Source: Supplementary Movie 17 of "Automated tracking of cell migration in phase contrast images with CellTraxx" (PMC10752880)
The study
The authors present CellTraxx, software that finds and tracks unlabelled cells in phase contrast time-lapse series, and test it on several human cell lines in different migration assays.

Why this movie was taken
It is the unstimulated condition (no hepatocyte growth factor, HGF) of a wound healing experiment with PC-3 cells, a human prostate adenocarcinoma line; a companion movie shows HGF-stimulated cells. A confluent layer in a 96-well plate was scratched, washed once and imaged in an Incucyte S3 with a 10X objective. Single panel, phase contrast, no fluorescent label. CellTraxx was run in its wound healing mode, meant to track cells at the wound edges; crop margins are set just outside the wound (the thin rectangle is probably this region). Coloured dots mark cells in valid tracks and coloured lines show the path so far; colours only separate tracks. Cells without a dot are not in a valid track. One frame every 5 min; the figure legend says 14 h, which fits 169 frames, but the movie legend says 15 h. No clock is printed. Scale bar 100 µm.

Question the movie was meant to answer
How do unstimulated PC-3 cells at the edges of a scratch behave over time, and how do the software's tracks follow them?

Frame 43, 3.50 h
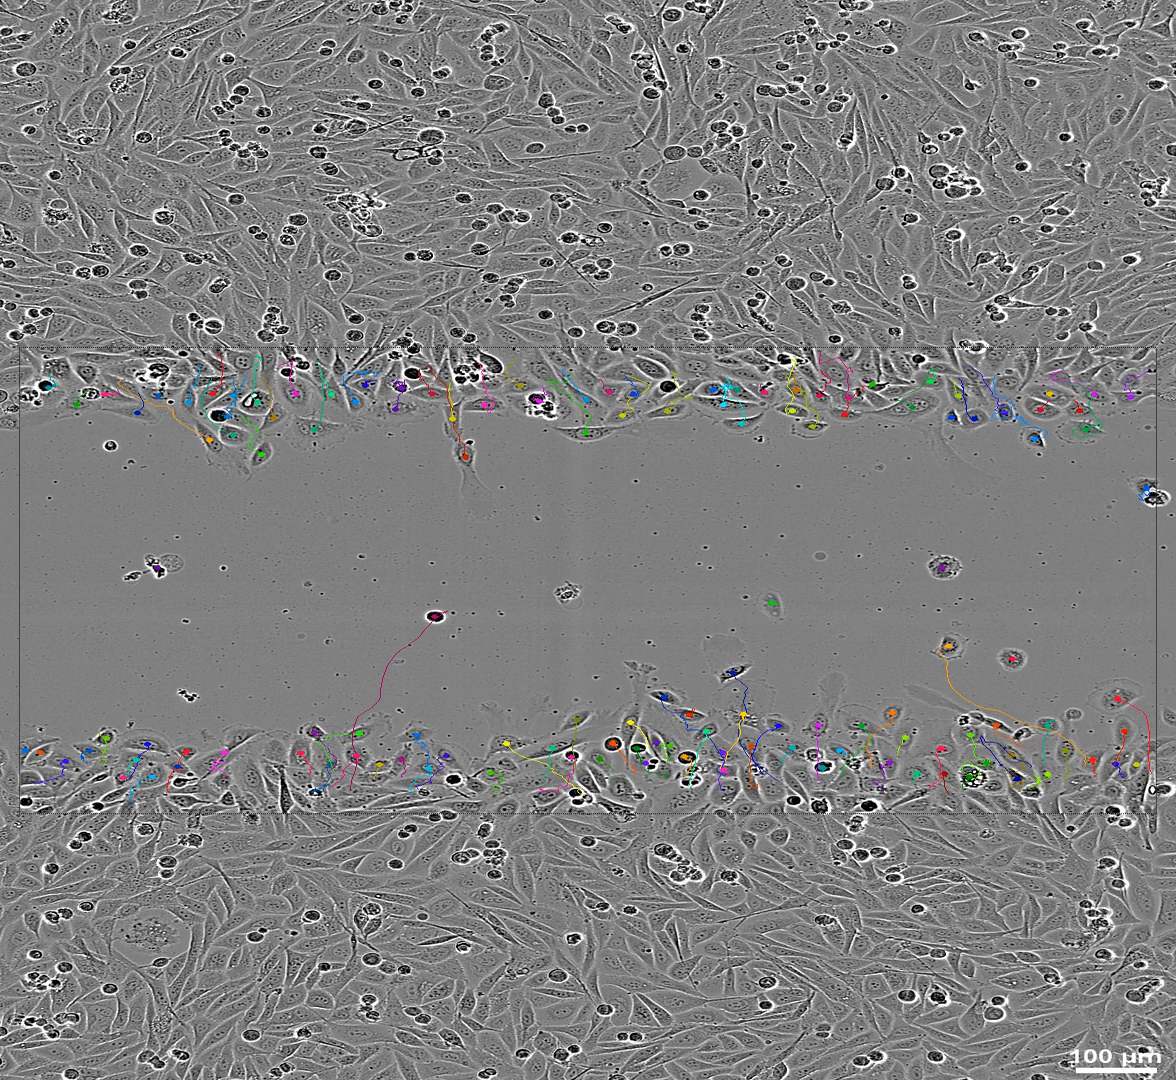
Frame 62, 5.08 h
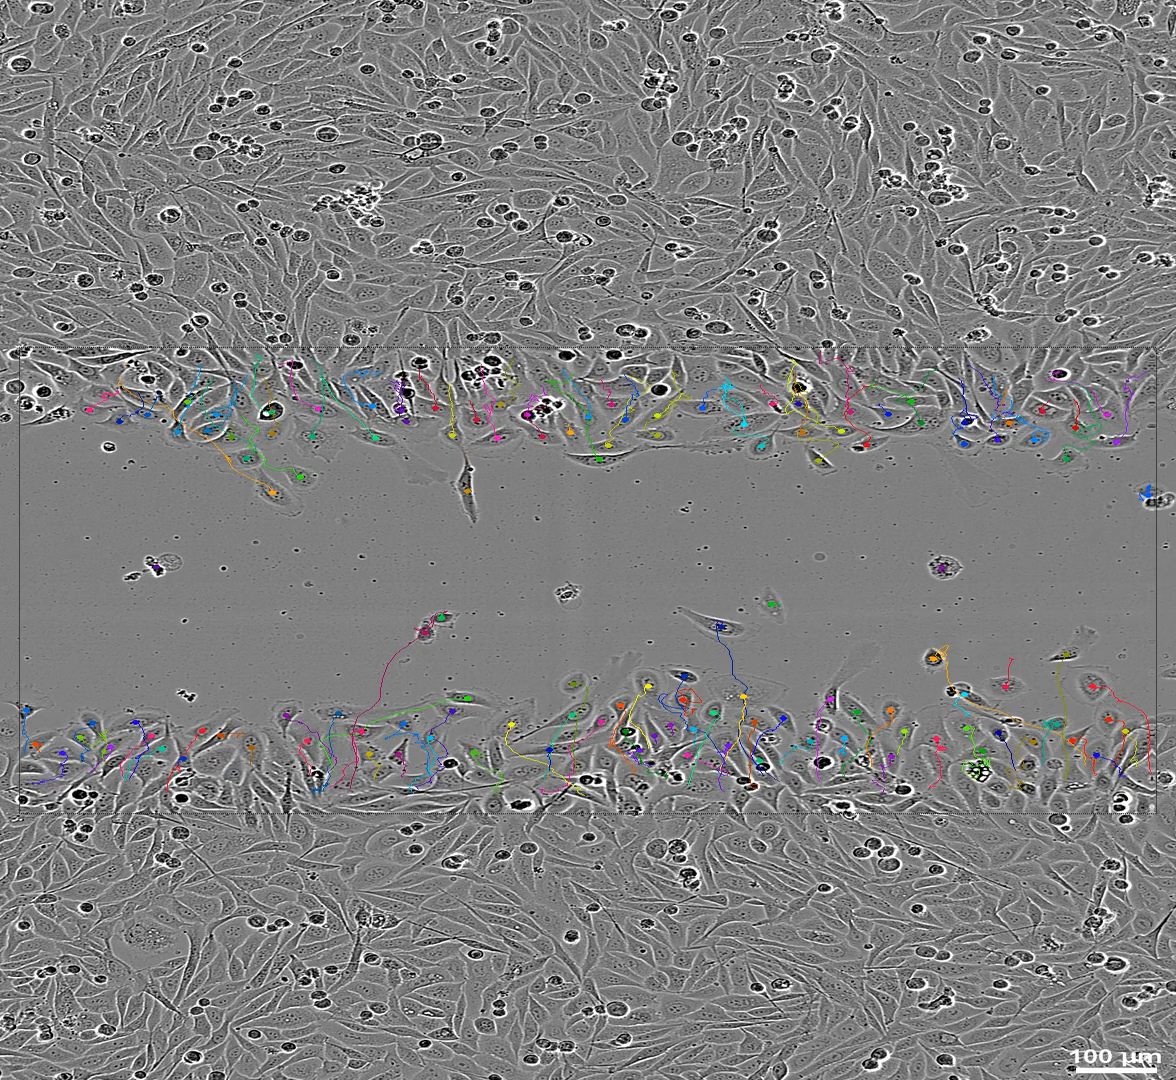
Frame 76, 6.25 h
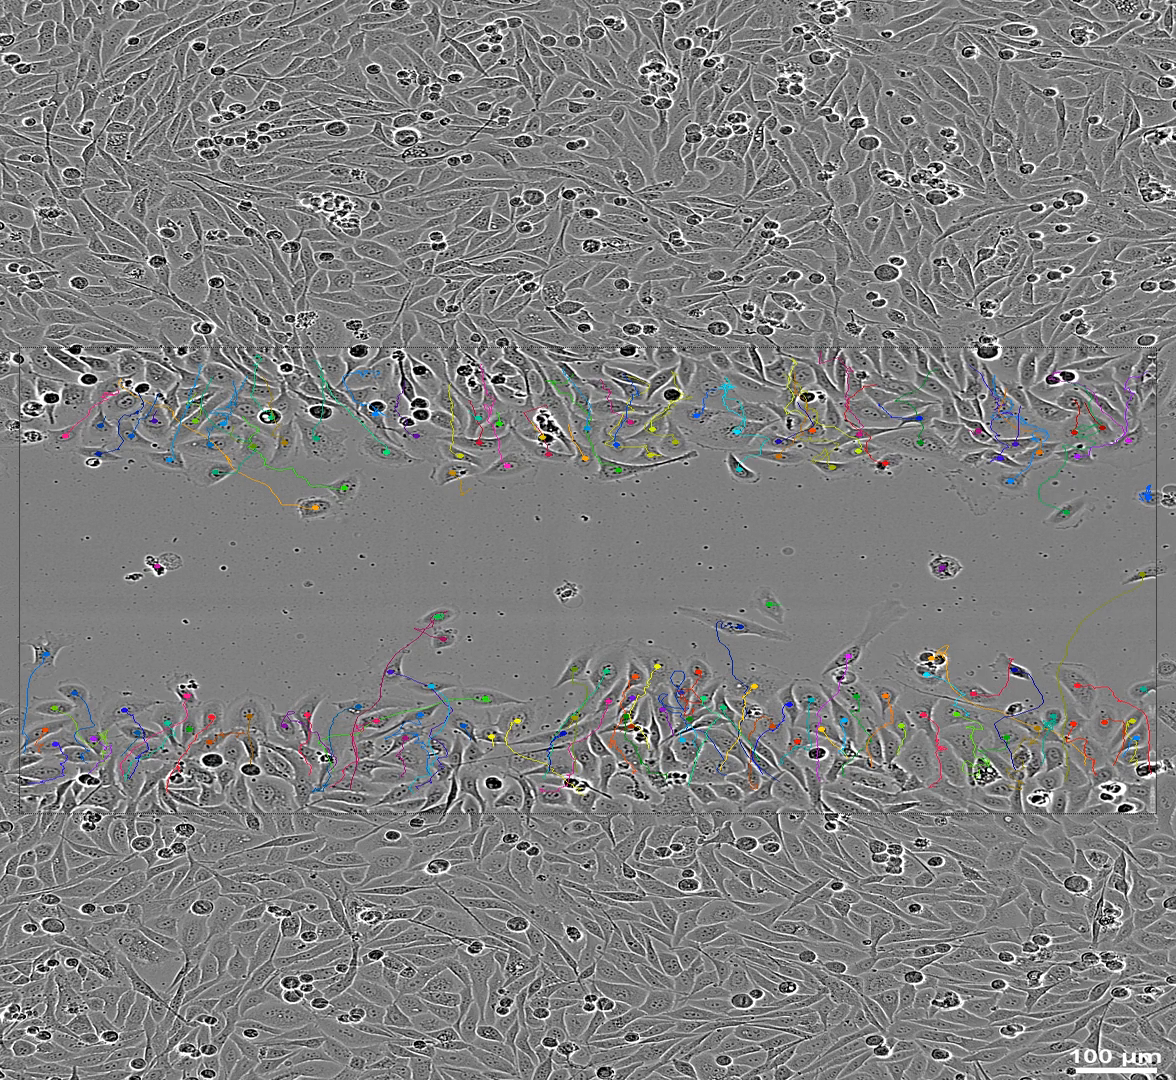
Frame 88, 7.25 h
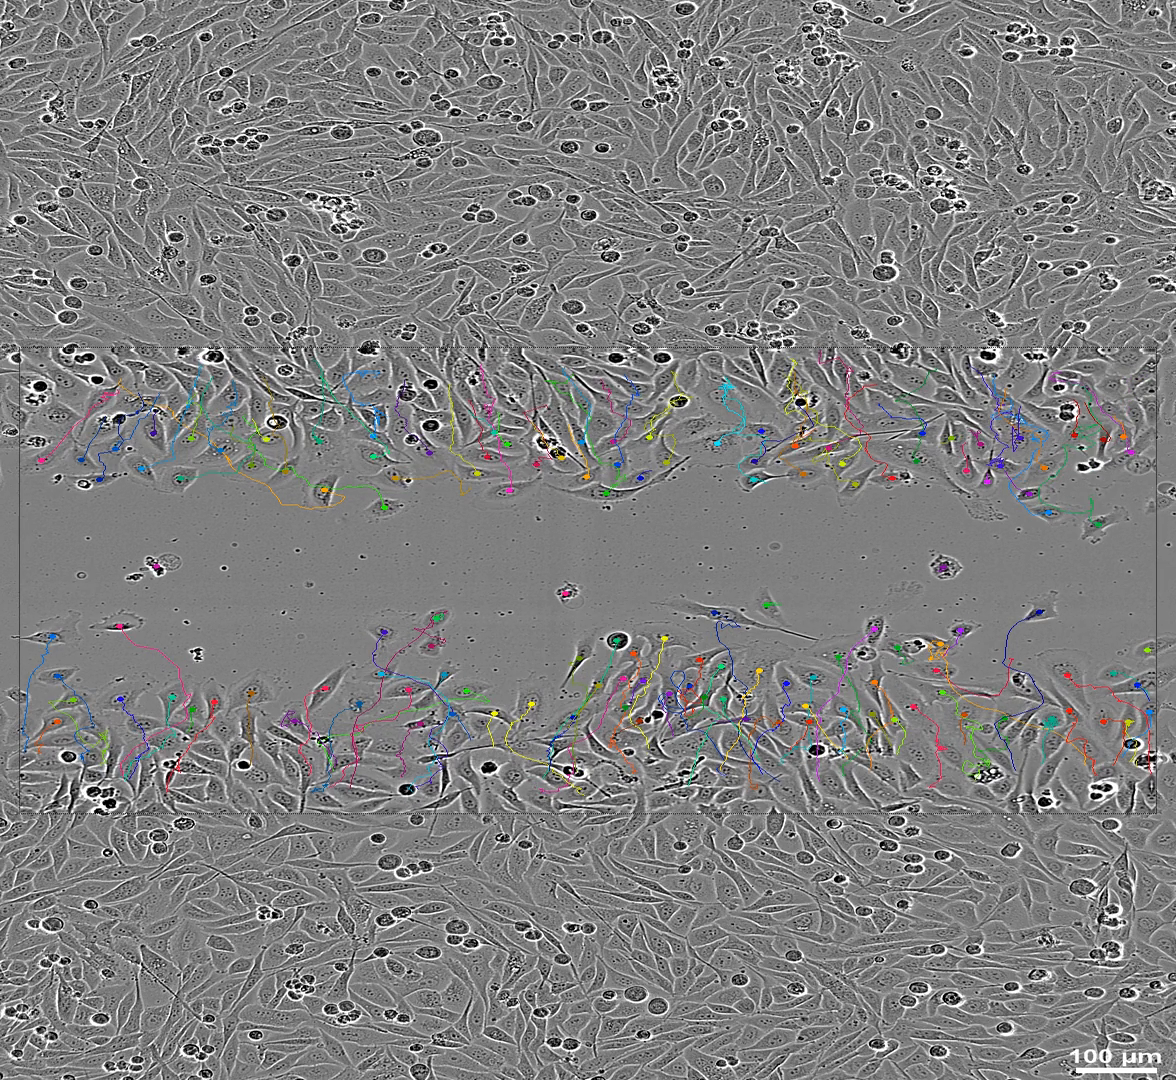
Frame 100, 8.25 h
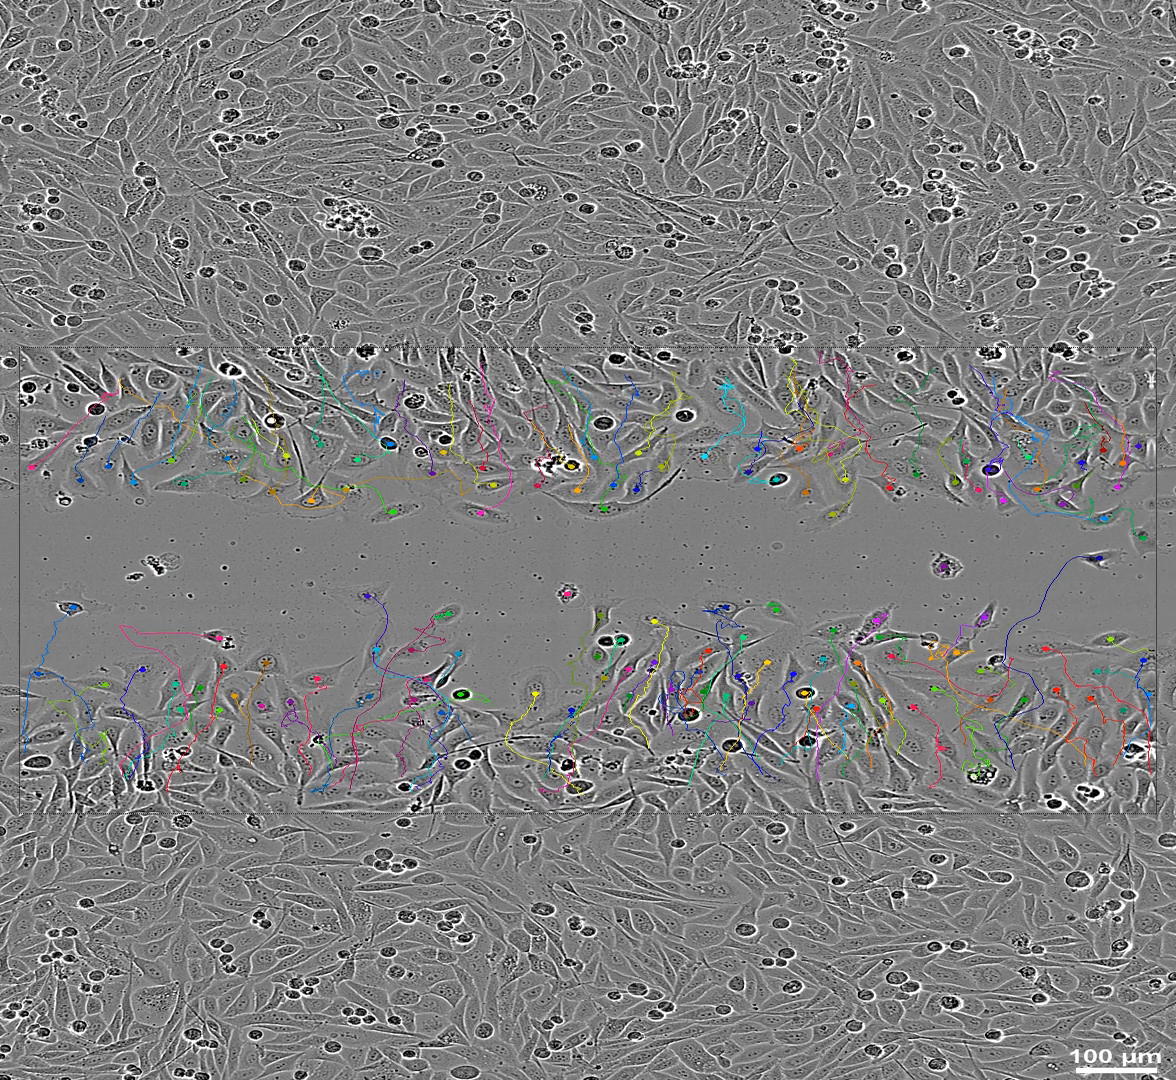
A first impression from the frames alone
A very long, thin-necked protrusion persists for hours far ahead of its cell body. Seen: a faint flat extension with a widened tip projects many tens of micrometres ahead of the body by about 3-4 h and is still spread at about 7.2 h. Its neck thins to faint edges while the body follows the same line, then the extension shortens by about 8 h. Known: in crawling cells the lamellipodium normally stays close to the body and detached or poorly coupled fronts collapse. Inference: protrusion at the tip seems uncoupled from traction on the body, perhaps through weak contractile coupling or a body held back by neighbours and by the rounded cells beside it. The tip might even have become a nucleus-free fragment for a time.

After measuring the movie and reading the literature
Long cell front advances while body lags, follows
At the edge of a scratch, one prostate cancer cell kept a thin, fan-tipped front about 52 to 94 µm ahead of its body for over five hours; the body barely moved at first and then followed it quickly, as expected of ordinary crawling in which the rear lets go late.

What could not be tested comes first: this is unlabelled phase contrast at 5 min intervals, so nothing here measures force, adhesion or membrane continuity, and I have no valid measured comparison with HGF-treated cells.

After a scratch, PC-3 cells at the border send thin sheets into the empty gap. In one of them, on the lower margin, a fan-tipped sheet with a narrow neck stands well ahead of its cell body for hours. It is real and at the stated place, though it begins earlier than stated, by 1.5-1.75 h.

With the tip marked by eye and the software's dot as the body, the lead grew from 52-60 µm at about 2 h to 94 µm at 4.6 h, was 79-91 µm until 6.8 h, and fell to 25 µm by 8.25 h. The tip advanced at 23-48 µm/h; the body crept at 12-14 µm/h, then moved at 43-55 µm/h from about 5 h, along nearly the same line. Image drift is too small to explain this. An automatic tip detector was unstable and did not confirm the steady tip speed.

Was the front uncoupled from the body? For the first hours the body lagged, so that part of the reading is right. But around the change the neck was narrow and bright-edged, the body lengthened into it, and it then followed for more than two hours. That suits a mechanically connected cell with a held rear. The rounded object behind it started forward at the same time and then trailed; whether it had been an anchor cannot be told.

There is no sign of a separate cell, and none of a lasting fragment: no nucleus appears in the fan, its edges run back to the body, and it collapses at 7.2-7.7 h as the body elongates into it. A brief break in the faintest frames cannot be excluded.

Three other examples of a long lead appear in this movie. A faster catch-up followed in 2 of 3 cells with a body dot, this one and a top-margin cell. In the third, a leftward-pointing cell, the fan vanished with little body movement, which speaks against a general rule. Fans also occur in the HGF movie, uncounted.

The source paper's figure of this experiment plots only speeds and tracks, and the text passages found describe no protrusions. The nearest opened paper, PMC9982589, describes stick-slip movement with slingshot-like rear retraction in glioblastoma cells on fibres. What is left as new is the size and duration in one PC-3 cell: a clear but ordinary example.

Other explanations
1. Front mechanically uncoupled from the body (the first reader's main idea): about 0.12. For: the tip speed changes little when the body is released, and in the leftward-pointing cell the fan is lost without a clear catch-up. Against: in the measured cell the body follows the same line at 43-55 µm/h with a lead of 71-94 µm from 4.6 to 7.4 h, and the neck looks taut.
2. Body pushed from behind by the sheet or a rounded neighbour: about 0.07. For: the sheet is advancing too. Against: the cell moves ahead of the sheet and the rounded object trails it.
3. Nucleus-free fragment for a time: about 0.03. For: the neck is very faint at frames 82-88. Against: neck edges run back to the body in nearly every frame, and fan and body end up joined. A brief break cannot be excluded without a membrane label.
4. A separate flat cell: about 0.02. No nucleus is seen in the fan, and it is absorbed by frame 93.
5. Membrane or matrix trail: about 0.01. It advances and changes shape ahead of the body.

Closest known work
Nearest: PMC9982589 (opened): U251 glioblastoma cells on suspended fibres move by stick-slip, with trailing edges retracting "in a slingshot manner"; loss of IRSp53 makes the nucleus lag. Same: stretch then rear release, and the idea of nucleus lag. Differs: fibres and another cell line; here a flat plate and a fan-tipped sheet.
PMC6863396 (opened): migration as cycles of front protrusion and rear retraction; elongated cells when rear retraction is impaired. Differs: 3D matrix, perturbed cells.
PMC4484447 (opened): PC3 cells expressing Synpo2 make very large sheet-like, Arp2/3-dependent lamellipodia. Differs: no multi-hour lead in the passages read.
PMC4029798 (opened): Rac1-driven PC-3 lamellipodia, full length in 5-6 min, receding when Rac1 is switched off. Differs: minutes, not hours.
PMC10881163 (abstract only): fibroblasts show abrupt retraction of a narrow trailing edge.
The 1D stick-slip paper cited in PMC9982589 could not be opened.
Left as new: only the numbers for one PC-3 border cell (lead of 52-94 µm for over 5 h).

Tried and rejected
Automatic tip detection jumped onto debris or seam lines and gave 21, -19, 42 and 61 µm/h, so hand-marked tips were used, compared by eye with the kymograph. An automatic census of flat lamella depth picked up this cell and neighbours in the unstimulated movie but its mask leaked into the noisier HGF background; no HGF comparison is claimed, and its counts are not used. Early scripts gave no output or failed. A fragment, a separate cell and a trail were looked for and not found. An earlier statement that the neighbours all end the same way was withdrawn: the leftward-pointing cell does not clearly catch up. Literature searches found no report of this lead in PC-3 among their hits.

